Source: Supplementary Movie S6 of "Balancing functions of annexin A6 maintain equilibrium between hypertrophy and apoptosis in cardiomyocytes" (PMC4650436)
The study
The authors treat H9c2 rat cardiomyocytes with phenylephrine (PE), a hypertrophic agonist, for up to 72 h, change Anxa6 levels, and examine mitochondria and cell death signalling, including the enzyme Parp1.

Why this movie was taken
To look at mitochondria when Anxa6 is knocked down and Parp1 is blocked. The cells stably express Anxa6 shRNA, were pretreated with a Parp1 inhibitor (methods: 10 µM, 30 min), then given PE for 48 h (methods: 100 µM). Live confocal imaging. Red shows mitochondria (probably mito-RFP, as in a companion movie), green is probably the tGFP marker of shRNA expression, and blue is probably Hoechst-stained nuclei; this movie's legend does not state the colours. One main view with two magnified insets, arrows linking them to their regions. The printed clock runs from 00:00:00 to 00:04:10 over 26 frames, about 10 s apart. Scale bars: 20 µm (main), 5 µm (right inset), 1 µm (left inset).

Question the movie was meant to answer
What are the shape, connections and movement of mitochondria in these cells, and do they change over the recording?

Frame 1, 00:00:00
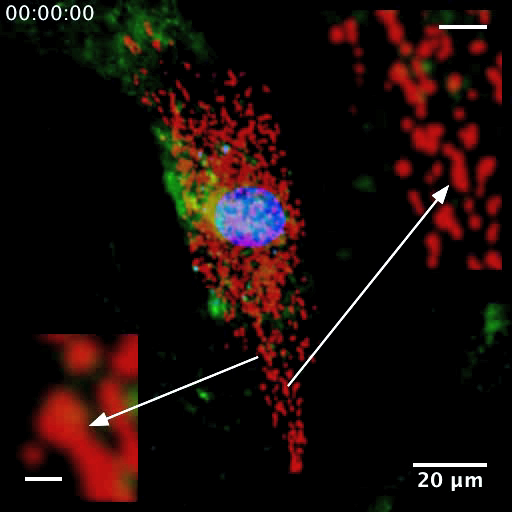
This H9c2 cardiomyoblast holds a population of mitochondria whose form normally reflects a balance: mitofusins and OPA1 join them, Drp1 divides them, and microtubule motors spread them through the cell. PE drives hypertrophic signalling and raises energy and calcium demand. Anxa6 is a calcium-dependent membrane-binding protein; in fibroblasts it associates with Drp1, and its loss gives fragmentation that a Drp1 inhibitor prevents (PMC3544845). Overactive Parp1 depletes NAD+ in atrial cardiomyocytes (PMC6428932), which could starve mitochondria, so the experiment probes how mitochondria look and move when Anxa6 is depleted and Parp1 is blocked.

After 48 h of PE, the mitochondria are largely fragmented: the mitochondrial marker shows mostly separate dots and short rods rather than a long branching network. Two thread-like runs stand out, one about 15 µm long at the broad end and one over 10 µm long at the base of the tapered process; each could be one long mitochondrion or several lined up. Mitochondria still reach the tip of the process and crowd around the nucleus, where connections cannot be resolved. One magnified mitochondrion has a rounded head nearly 2 µm wide continuous with a broad rod, perhaps local swelling, a division or fusion intermediate, or overlapping organelles (its sizes follow the main view's scale; the inset's own bar would make them about a third smaller). The nucleus is oval and neither shrunken nor broken up, so there is no sign of late apoptosis. The probable tGFP signal is patchy, consistent with shRNA expression but not a measure of Anxa6 loss. One frame cannot show whether fission, fusion or transport is active.

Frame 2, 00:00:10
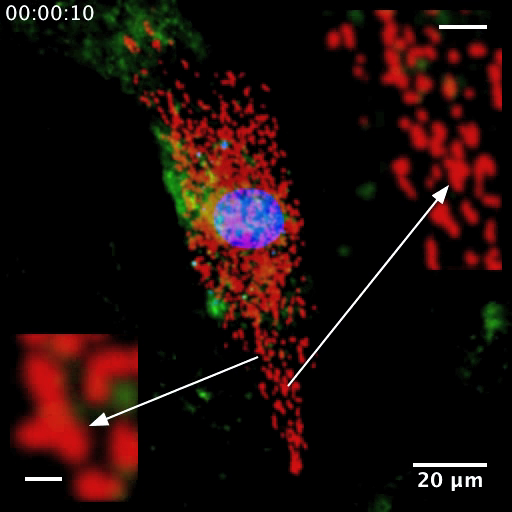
The mitochondria are mobile and pliable even though the population stays fragmented. In 10 s many dots and short rods in the tapered process shift, turn or change outline, mostly by about a micrometre or less, while the cell's outline and the overall spread of mitochondria hold. Such small, uncoordinated steps fit brief motor pulls and cytoskeletal jostling better than sustained transport along microtubules, though crowding makes individual identities uncertain at this interval.

The mitochondrion with the rounded head now appears as an elongated, forked body with a side arm near where a separate small dot lay. That dot may have docked or fused, but close apposition or movement through the focal plane would look the same; proof of fusion would need shared matrix contents or lasting joint movement. The quick loss of the round head makes stable swelling, suggested earlier, less likely. The nucleus remains intact.

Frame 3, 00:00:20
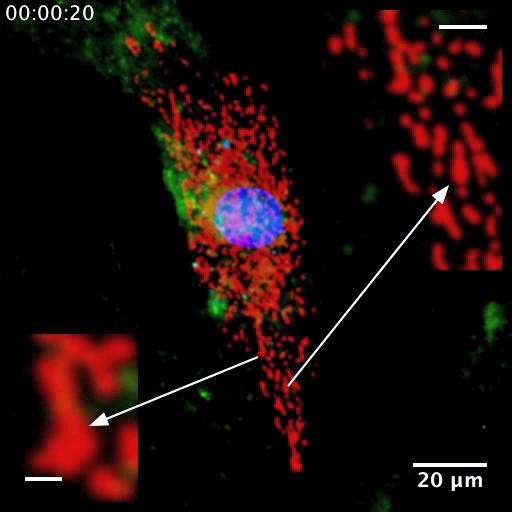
The mitochondria keep reshaping, although most remain separate dots and short rods. Halfway along the tapered process, a crowded cluster has opened into slim rods roughly parallel to the cell's long axis, probably guided by microtubules, which are not labelled here. The two thread-like runs persist: the one at the base of this process is about 10 µm long and the one at the cell's opposite end about 15 µm, with no clear gap along either. These could be fused mitochondria or separate ones lined up end to end at this resolution, but holding their continuity over 20 s makes a chance line-up less likely.

The magnified mitochondrion lies in the lower part of the basal run. It keeps its side arm while the whole body shifts by a fraction of a micrometre, which weakly favours a real connection. The gap between its two lower arms has filled into a broad foot, and a hooked neighbour now appears bridged to its upper end, by contact, fusion or overlap. The returning width suggests a pliable organelle rather than steady swelling. No clear division is visible.

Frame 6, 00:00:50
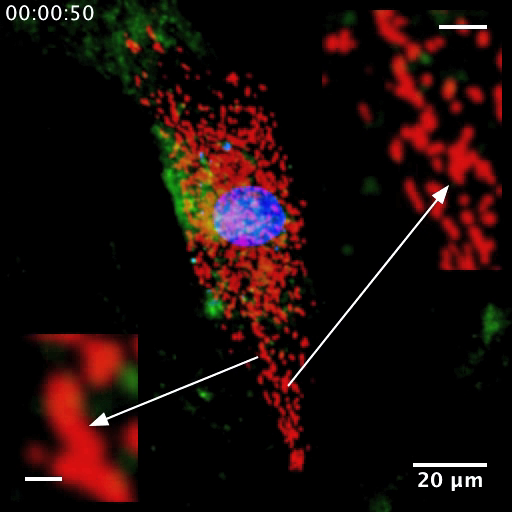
The mitochondria keep making and breaking contacts without building a lasting network. The magnified mitochondrion parts from its hooked neighbour, comes close again, then separates with a clear gap. This touch-and-go behaviour suggests contact or brief "kiss-and-run" fusion, a form described in other cells (PMC3359327), more than stable fusion. Its foot narrows within 10 s, leaving a faint dot beside it. That could be fission or the end of an overlap, and it weakens my earlier case for a real side connection. The lower end meanwhile joins, or comes to overlap, a body that had been separate.

In the process, slim parallel rods progressively gather into zigzag and branched clusters, probably through uncoordinated motor pulls. Both thread-like runs come apart. The one at the opposite end, continuous for the first 40 s, kinks and splits within the last 10 s, and the basal run is interrupted where the magnified mitochondrion has parted from its neighbour. After such a period of continuity, fission of a long tubule and separation of aligned mitochondria both fit, and a small focal shift could contribute to the most recent changes. The population remains fragmented and the nucleus intact.

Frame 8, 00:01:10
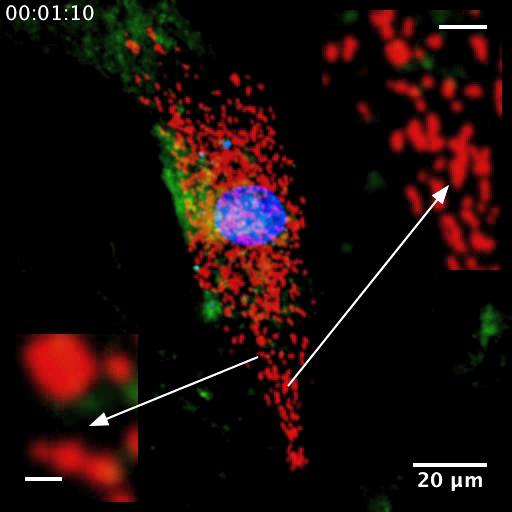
The mitochondria lose contacts faster than they gain them over these 20 s, so the population looks even more punctate. The magnified mitochondrion separates from the body at its lower end within 10 s, then draws back until the gap is about 1.7 µm. That contact looked newly made in the previous note, so its loss fits a transient touch or kiss-and-run better than division of a long-established mitochondrion, though Drp1-driven fission is possible. Below the gap, the separated fragments line up into a chain, by contact or fusion. The basal thread-like run is thereby lost: where it ran, a round body and a few short pieces remain.

As it retracts, the upper body turns from a rod about 1.4 µm wide into a nearly round body 2.5 to 3 µm across. Probably it recoils once the stretching pull is released, but tilting, merging with a neighbour or local swelling could look alike. Rounding therefore recurs, and I dismissed swelling too readily; most neighbours stay slim, arguing against general swelling.

The zigzag clusters in the process loosen in part into dots and parallel rods, showing that these groupings are temporary too. The nucleus stays intact.

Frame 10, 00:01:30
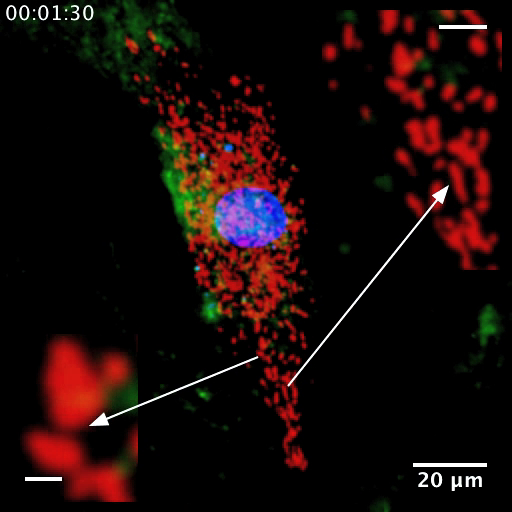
The rounded mitochondrion loses its shape as quickly as it gained it, so its rounding looks like movement or rearrangement rather than swelling. Within 10 s it becomes a lobed body with an upward stem, a side lobe and the small neighbouring dot pressed against it; 10 s later it is a slimmer oval about 3.5 µm long. This corrects my last note: recoil or swelling now explains the round shape less well than a folded or tilted rod, or several mitochondria overlapping. The dot then draws back to little or no contact.

The chain below splits into separate bodies within 10 s, favouring contact over stable fusion, although fission is possible. One of them closes most of the 1.7 µm gap, coming within about half a micrometre of the oval.

In the process, two rods briefly form an arch, then part, while others nearby cluster or line up toward the tip. Contacts are therefore regained as well as lost, but the population remains fragmented and the nucleus intact.

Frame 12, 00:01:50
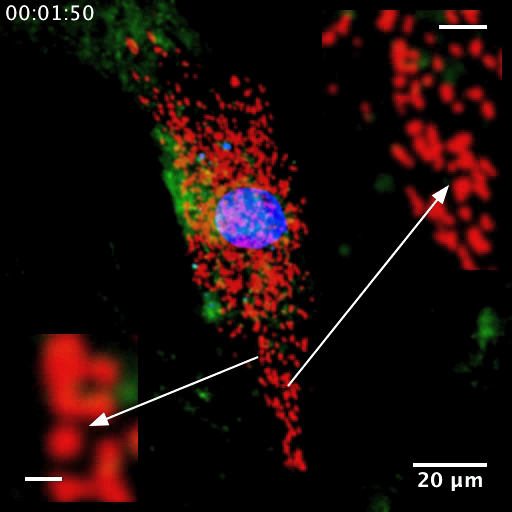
The mitochondria keep exchanging partners, and the oval one reopens into a forked shape much like its earlier one. Within 10 s it spreads a broad foot and the small dot meets its side; by 10 s later, the rod, dot and foot almost enclose a gap under 1 µm wide. This makes the compact oval more likely a folded rod or closely packed mitochondria than a swollen organelle. The dot's repeated return suggests tethering or simple crowding as well as fusion, and this brief, incomplete loop is not evidence of a stress-type ring mitochondrion.

The body that had nearly met the oval instead joins or overlaps a neighbour below within 10 s, then appears as a separate round dot about 1 µm across. Fission is possible, but rapid uncoupling or tilting fits equally well.

In the process, parallel rods first line up, then give way to shorter, clustered bodies, consistent with temporary alignment or some rods turning out of the focal plane. Overall, the population stays fragmented and the nucleus intact.

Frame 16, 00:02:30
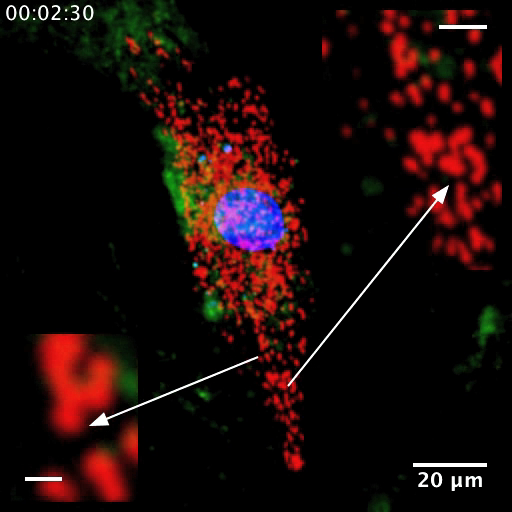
The magnified mitochondrion now gains a contact that lasts, unlike the brief touches so far. Within 10 s the round dot below it disappears as a separate body while the foot swells downward, most simply because the dot joins it, though the dot could also have moved away or left the focal plane. A rounded lower end then persists for the next 30 s and moves with the upper body. This is the best candidate for fusion yet, although tight tethering or overlap remains possible without evidence of shared matrix.

The small side dot at first stays distinct, then merges with the foot by about 20 s later, and together they form a curved arm. The near-closed loop has therefore become a hook, open at its upper end, which further argues against a stable ring. A rod that had come within about 0.6 µm of the lower end lies about 1 µm away again.

In the process, neighbours gather into a compact cluster with one curved body, while the zigzag chain toward the tip breaks into dots. Local joining therefore still builds no network, and the nucleus remains intact.

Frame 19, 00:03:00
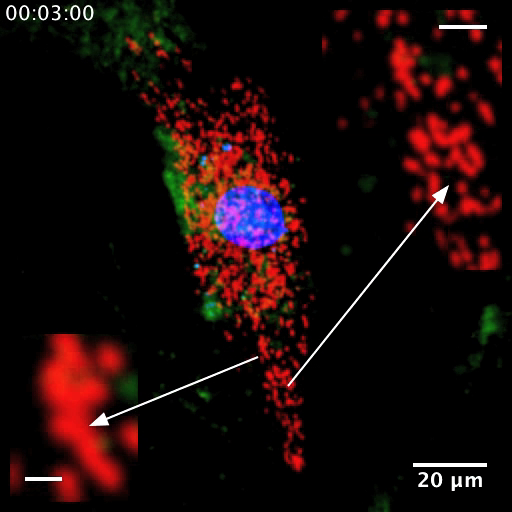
The magnified mitochondrion trades partners again. By 20 s its lower end has lengthened into a fork, with one leg meeting the rod that had lain about 1 µm away. After another 10 s that leg remains, part of a continuous body about 6 µm long, while the other is gone, leaving a dot below that may or may not be its remnant. The fusion candidate from my last note has therefore not clearly lasted. The new link is only 10 to 20 s old, so contact or overlap remains as likely as fusion.

The curved arm also breaks within about 20 s: its tip rounds into a separate dot that stays apart, leaving a stub. This could be Drp1-driven fission, but the arm probably included the returning side dot, so release of an attached neighbour fits at least as well.

Farther along the process, the curved cluster is rearranged, and for about 10 to 20 s small mitochondria line up between it and the rod before this line breaks. Alignment again fails to become a lasting connection. The population remains fragmented yet mobile, and the nucleus intact.

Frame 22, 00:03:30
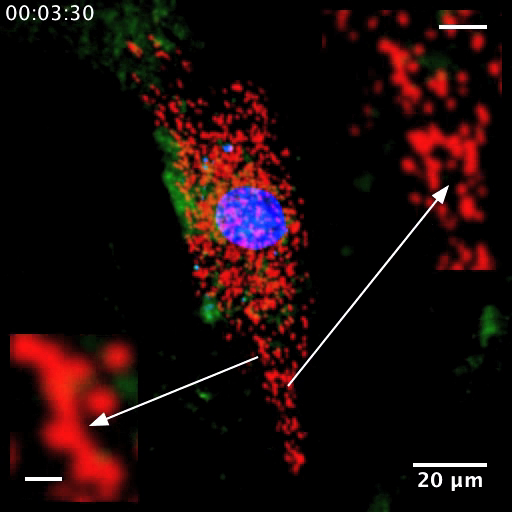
The magnified mitochondrion keeps its lower link while the rest of it remodels, a persistence that most earlier contacts lacked. The link narrows to a slim neck by 20 s but is still there at 30 s, and it survives repeated shape changes above it. Having now been visible for about 40 s, it is a stronger candidate for fusion than in my last note, although a tight tether remains possible.

The upper body gathers into an oval about 2.3 µm wide by 20 s, then within 10 s gives way to a slim, bent body that spans about 7 µm together with its lower link. Such rapid reversal again favours folding and unfolding, or overlap, over swelling. Its newly extended upper end may include a neighbour. In that same step a dot comes free from its side. A knob was already visible at about this place 20 s earlier, before the oval hid it, so release of a neighbour pressed against the body fits better than a new Drp1-driven division.

In the process, the cluster farther toward the tip opens into an arch around a small gap, still without forming a lasting network. The population stays fragmented and the nucleus intact.

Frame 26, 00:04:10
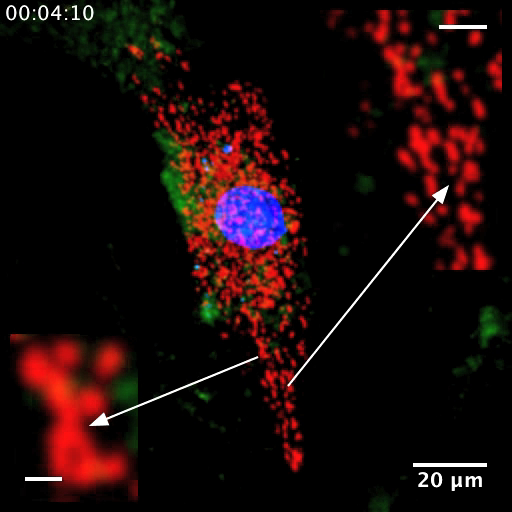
The magnified mitochondrion narrows at its lower link without dividing. At 20 s the upper body bunches into an oval and the neck thins, but 10 s later the neck is broad again, and by the end it merges with a wide foot. Visible for about 80 s through repeated stretching, this link is the movie's strongest fusion candidate. Shared matrix remains unproven, and stable tethering is possible.

Its upper end, which I suspected included a neighbour, draws back from the material beyond it and rounds up. A shoulder becomes a separate dot, by fission or release, while the freed side dot presses against the body without clearly merging.

In the process, the arch breaks into dots and short rods, but near its base short mitochondria line up again toward the magnified one, and a curved row about 10 µm long forms at the broad end. Both rows dim along their length, so they look like alignments more than continuous tubules. Across the full 4 min 10 s, the mitochondria remain mostly fragmented and locally mobile; the two early long runs break, and no lasting network develops. The nucleus stays intact. Without a comparison cell, this movie alone cannot assign that state to PE, Anxa6 loss or Parp1 inhibition.

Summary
This H9c2 cell's mitochondria touch, part and are pulled about, probably by a cytoskeleton not labelled here; some of these events may be fusion or fission. After 48 h of PE, with Anxa6 depleted and Parp1 blocked, they form mainly separate dots and short rods, plus two thread-like runs of about 10 and 15 µm, yet still reach the process tip. They shift locally, mostly by a micrometre or less per 10 s. Both runs break between 00:00:50 and 00:01:10, as the magnified mitochondrion, part of the basal run, makes brief contacts, retracts and rounds. By 00:01:30 it is lobed, then oval, which favours folding, tilting or overlap over swelling. A contact made by 00:02:00 proves impermanent, but one first seen at 00:02:50 lasts about 80 s, to the end, narrowing without breaking. It is the best fusion candidate, though tethering is possible. Separations throughout fit Drp1-driven fission or simple release. Alignments and clusters form and disperse. No lasting network develops, and the nucleus shows no condensation or fragmentation.

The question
The mitochondria are mostly dots and short rods. Most connections are brief, and movement is mainly local, with little sustained transport. Contacts and individual shapes change within 10–30 s. The population stays fragmented; its one clear change is loss of the two long runs by about 00:01:10, and the rows seen at 00:04:10 only partly replace them. The movie answers the question partly. The frames at 00:00:00, 00:01:30 and 00:04:10 show the fragmentation; those from 00:00:50 to 00:01:10 show transient contact and loss of the runs, and those from 00:02:50 to 00:04:10 the lasting link. The 10 s interval and limited resolution cannot separate fusion from overlap.

The paper's companion movies add context. The mitochondrial pattern here rearranges about as fast as in an Anxa6-EGFP cell after 48 h of PE, whose mitochondria are more tubular, whereas in an Anxa6 shRNA cell given PE, with no inhibitor mentioned, it barely changes throughout. This fits Parp1 inhibition preserving mobility more than shape, but these are single cells imaged under different settings, so the cause is not proven.

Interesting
1. Mitochondria at the outermost edge of the broad end draw gradually 2–3 µm nearer the nucleus by 00:04:10, a little under 1 µm per minute, and rods in the adjoining tGFP-positive area move similarly while the nucleus hardly moves. I overlooked this earlier. It could be slow edge retraction or actin-driven flow; I am fairly sure of the shift but unsure of its cause. Membrane and actin labels with mitochondrial tracking would test it.

2. The nucleus has a small corner on one side, under about 1 µm high. A faint bump is there in the opening frames; a sharper corner is clear from about 00:02:00 and still present at 00:04:10. Cytoskeletal force or local lamina weakness could produce it, but the Hoechst signal also brightens over the movie, which could simply make it easier to see. My confidence that it grows is low. Z-stacks with lamin and actin markers, then actin disruption, would help.

3. Small spots in the probable Hoechst channel persist in the cytoplasm near the nucleus, and one briefly touches its edge around 00:02:10–00:02:30. They may be dye-loaded lysosomes, autofluorescent material or extranuclear DNA. I am confident they are present, not of their identity. Unstained controls, a lysosome marker and DNA antibody staining with DNase would distinguish these.

